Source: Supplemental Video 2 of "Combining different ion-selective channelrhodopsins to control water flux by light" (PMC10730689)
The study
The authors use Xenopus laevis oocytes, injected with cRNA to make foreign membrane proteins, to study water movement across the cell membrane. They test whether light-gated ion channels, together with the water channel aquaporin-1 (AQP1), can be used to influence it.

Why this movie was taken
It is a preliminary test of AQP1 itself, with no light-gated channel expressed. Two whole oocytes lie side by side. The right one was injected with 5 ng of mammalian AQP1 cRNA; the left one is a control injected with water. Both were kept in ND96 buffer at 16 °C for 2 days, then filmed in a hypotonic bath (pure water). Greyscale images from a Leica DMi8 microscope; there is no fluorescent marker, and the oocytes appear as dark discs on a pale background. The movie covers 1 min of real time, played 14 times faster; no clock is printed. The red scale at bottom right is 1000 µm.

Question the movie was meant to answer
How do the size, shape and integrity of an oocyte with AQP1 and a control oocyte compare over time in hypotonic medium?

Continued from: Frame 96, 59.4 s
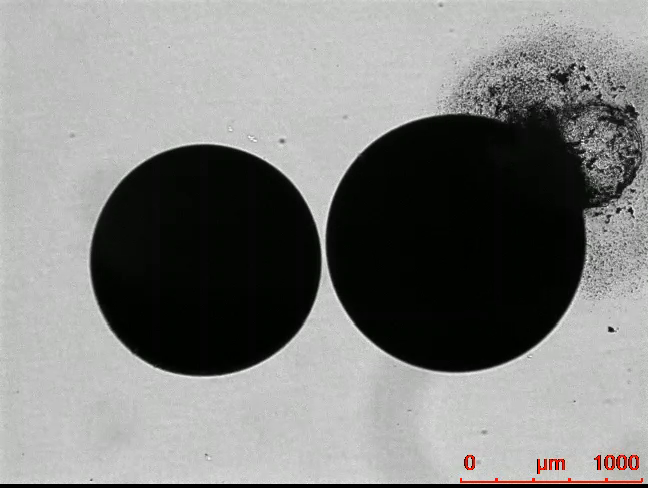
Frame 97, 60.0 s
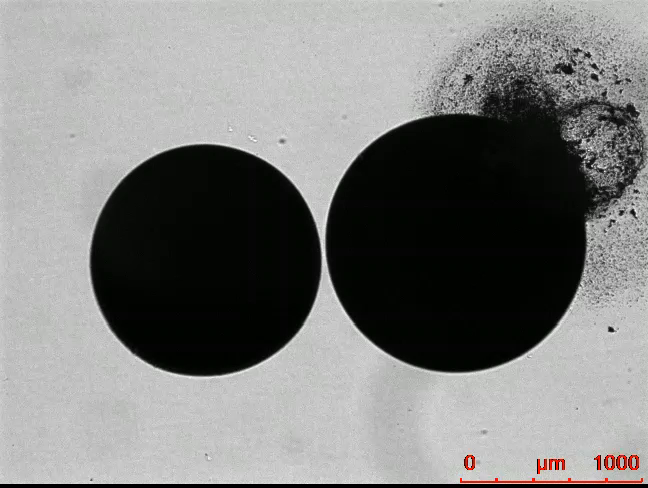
The AQP1 oocyte is still emptying through its open breach at the end of the minute. The opaque tongue I took for fresh cytoplasm at 55.0 s now wells up about 120 µm further toward the broken-up lobe, its front fraying into grains. The surrounding cloud spreads another 100 µm or so along the cell toward the control, and nearby clumps are carried 50-80 µm outward.

The rounded lobe barely advances. Outflow probably takes the easier path through the open side, while folded membrane, envelope or cohesive yolk holds this lobe together. Ragged material at its base reaches about 50 µm further down the cell's flank, either because the tear is lengthening or because spilled yolk covers the edge.

The body widens by another 4 µm or so, a second small gain since the breach widened, so water entry through AQP1 probably replaces slightly more than what leaves, although flattening could hide a loss. The control ends intact, about 5-6 µm wider than at the start. That is a gain of just over 1% in volume, which fits slow water entry through native membrane.

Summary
Water enters an oocyte osmotically from the dilute bath. AQP1 provides passive water pores that speed this entry but do not pump. At 0 s both cells were intact, the AQP1 oocyte about 1.38 mm across and the control 1.27 mm. The AQP1 cell widened steadily, by about 10 µm every 5 s and 40 µm by 20 s, or roughly 9% in volume. Its outline became somewhat rounder, partly because it seems to have rolled at 15 s. Unfolding microvilli and a stretching vitelline envelope probably accommodated the swelling. Between about 20 and 25 s its surface broke and granular cytoplasm, probably mostly yolk, spilled out. The body still widened by about 20 µm up to 45 s, suggesting that inflow exceeded loss. Between 45 and 50 s the breach widened, a large mass protruded and the body lost nearly 4% of its volume. Part of that mass broke up at 55 s, and cytoplasm was still emerging at 60 s while the body regained a few micrometres. The control stayed intact and crept up by only 5-6 µm, just over 1% in volume. New pictures arrived only about every 5 s, so apparent pauses say nothing about water flow.

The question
In hypotonic medium the AQP1 oocyte swelled, rounded up somewhat, burst and never visibly resealed. The control stayed almost circular and intact near 1.27 mm, swelling about twenty times more slowly, as native membrane should. For these two cells the movie answers the question clearly: 0.0, 5.0, 10.0, 15.0 and 20.0 s show the swelling, 25.0 and 35.0 s the rupture and first discharge, and 50.0, 55.0 and 60.0 s the wider failure. It only partly answers whether AQP1 was the cause. In the companion movie in hypertonic buffer, the AQP1 oocyte shrinks faster than its control and draws back from a clear envelope, which fits faster water movement in both directions. Bullfrog oocytes with AQP1 also burst in dilute buffer while controls did not (PMC5936062). Still, there is one cell per condition here, the starting sizes differ, and silhouettes cannot reveal flattening. Volume after rupture is therefore uncertain.

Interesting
1. The AQP1 cell burst after only about 9% visible swelling, although it started larger. It may have swollen before filming, or had a weak spot, perhaps at the injection site. Confidence is low to moderate. Film many oocytes from before bath exchange, with injection sites marked.

2. The body widened after rupture, from 25 to 45 s, and slightly again from 50 to 60 s. AQP1 inflow may outpace escape of viscous yolk through a breach. I am confident of the widening but only moderately of its cause, because flattening could mimic it. Image from the side as well, and after rupture switch to an isosmotic bath, which should stop further swelling.

3. The breach stayed open and failed again more widely between 45 and 50 s. Calcium-dependent repair may lack calcium in pure water, while continued inflow tears the envelope. I am confident of the second failure but not of its cause. Compare hypotonic baths with and without calcium at equal osmolarity, with membrane and envelope labelled; the labels would also show what holds the rounded lobe together.

